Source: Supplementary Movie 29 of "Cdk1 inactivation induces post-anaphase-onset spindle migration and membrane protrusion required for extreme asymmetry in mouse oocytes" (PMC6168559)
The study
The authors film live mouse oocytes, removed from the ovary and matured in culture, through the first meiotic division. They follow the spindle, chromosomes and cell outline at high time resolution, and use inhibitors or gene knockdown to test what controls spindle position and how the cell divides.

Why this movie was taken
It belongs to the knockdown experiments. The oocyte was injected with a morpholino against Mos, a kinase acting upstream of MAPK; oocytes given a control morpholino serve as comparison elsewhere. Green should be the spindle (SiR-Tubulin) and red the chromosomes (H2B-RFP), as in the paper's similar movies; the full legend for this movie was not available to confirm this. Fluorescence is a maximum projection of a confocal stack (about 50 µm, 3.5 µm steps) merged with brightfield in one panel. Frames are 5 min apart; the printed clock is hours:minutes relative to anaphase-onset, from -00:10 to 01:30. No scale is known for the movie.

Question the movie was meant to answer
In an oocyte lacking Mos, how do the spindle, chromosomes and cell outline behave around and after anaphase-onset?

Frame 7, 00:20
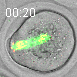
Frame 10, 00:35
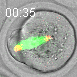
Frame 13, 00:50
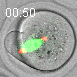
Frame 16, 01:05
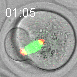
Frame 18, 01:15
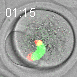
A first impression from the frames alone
The furrow falls at the outer chromosomes, leaving almost the whole midzone on the egg side and unpinched. Seen: from 00:30 the boundary shadows cross near the outer set. By 00:50 that set lies at the cap-egg boundary and the dense midzone lies inside the egg outline without narrowing. Established: central-spindle signals normally guide the furrow between separated sets. Inference: cortical or chromatin-derived cues may override the midzone here, or the cleavage plane was set before the spindle shortened inward. The likely risk is a large polar body with few or no chromosomes.

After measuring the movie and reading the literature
Misplaced furrow is probably an overlapping-cells view
In one oocyte lacking Mos the furrow seems to fall right at the outer chromosomes, but the small daughter cell's rim can be traced on over the egg, so the flat picture overlaps two cells and cannot show that the middle of the spindle was left out of the furrow.

The test that would settle this, a membrane-labelled stack, cannot be run on this movie. What follows concerns one oocyte.

When a mouse egg divides, the furrow normally cuts the spindle at its midzone; the source paper measures this at about half-length in 20 oocytes. In this Mos-depleted oocyte the furrow seems to fall beside the outer chromosomes.

The appearance is real. In four of four frames from 00:25 to 00:40, a line between the cap-base notches crosses the spindle 20-27% from its outer pole. From 00:45 the outer chromosomes lie on the egg outline. The midzone does not pinch: its relative width is 1.12-1.29 to 01:05 and 1.23 at 01:30, whereas four of five comparison movies fall below 0.7 by 00:50.

But the egg outline is not the whole division plane. From 00:55 the cap rim continues inside it, so the two cells overlap in depth. A dark-line search in four of four frames, 00:55-01:10, puts the outer chromosomes inside the rim circle and its crossing at 0.54-0.64 of spindle length. That search was guided by my hand circle; hand points alone give a wide range, 0.39-0.90. Overlap is seen; an exact crossing is not established, and enclosure in plan does not prove containment. The Methods merge a maximum projection with brightfield. That the true plane lies near mid-spindle is inference. The projected spindle shortens by 40%, from tilt, shortening or both.

Two measurements remain against me. The early offset precedes any visible overlap, so a modest real offset is possible. And at 01:30 the midzone is still wide, when untreated Movie 31, wide at 00:45 (0.92), had thinned to 0.52; delayed or failed cleavage is not excluded.

In zero of five other movies does the furrow fall at the outer chromosomes; none is Mos-depleted. Fig. 7b shows this oocyte as a large polar body, and Supplementary Fig. 12 shows about half of 108 Mos-depleted oocytes with large polar bodies, one panel with a polar body overlapping the egg.

The nearest paper, PMC7341875, reports off-centre furrows nearer the leading pole after Nampt depletion and single deep furrows in over a third of Mos-depleted oocytes, explained by slow midzone movement. A residual true offset here would be of that kind. That a cortical or chromatin cue overrides the midzone was not tested by anything imaged, and a polar body without chromosomes is not shown.

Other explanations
(1) A real, modest off-centre furrow nearer the leading pole, from a long slow spindle (about 23%; can coexist with overlap). For: notch line 0.20-0.27 in 4 of 4 frames; off-centre ingression nearer the leading pole in Nampt-depleted oocytes and a single deep furrow in over a third of Mos-depleted oocytes. Against: notches here are on both sides; later rim does not sit at the outer set. It would be a known kind.
(2) Cortical or chromatin cue overrides the midzone, leaving the midzone whole in the egg (about 3%). For: appearance and no pinch by 01:30. Against: rim encloses the outer set and, in the guided search, 42-68% of spindle pixels in plan. No cue, ring or RhoA was imaged, so the cause is untested.
(3) Cleavage delayed or failing (about 4%). For: no pinch by 01:30, ratio 1.23; both sets overlie the egg. Against: Fig. 7b labels this late stage polar body extrusion; untreated Movie 31 narrows only late (0.92 at 00:45, 0.52 at 01:30). At 01:30 Movie 31 had pinched and this oocyte had not. The movie ends too early to decide.

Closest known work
Nearest: PMC7341875 (opened as text, figures not viewed). Same: long slow spindle, broad bulge, large polar body; Nampt-depleted oocytes furrow typically off-centre nearer the leading pole; Mos depletion gives a single deep furrow in over one third versus none in controls. Differs: the off-centre position is stated for Nampt, not Mos; slow midzone motion is the explanation given, not a cue overriding it. Left as new: at most, one Mos-depleted oocyte with an apparent offset at 0.20-0.27 of spindle length, possibly projection.
PMC6168559 (source, opened): same oocyte, large polar body, impaired migration; no offset reported in passages read.
PMC3179692 (opened): meiosis II; midzone induces a unilateral furrow and spindle rotation. Differs: second meiosis, normal Mos.
PMC3256179, PMC8448345, PMC12542822: search entries only.

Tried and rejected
Straight-axis widths fail once the spindle bends (0.80 at 01:15); repeated along a curved midline (1.13). Midzone brightness dropped because green saturates. The hand circle alone was too weak: bootstrap crossing 0.39-0.90, and outer-rim-only fits give larger circles enclosing the whole spindle, so an exact crossing is not claimed. Tilt versus shortening cannot be separated. Drift cannot produce the offset, as outline and spindle are compared within one frame. A polar body without chromosomes is not shown: the outer set falls inside the rim in plan in 4 of 4 frames, though plan position is not proof of containment.

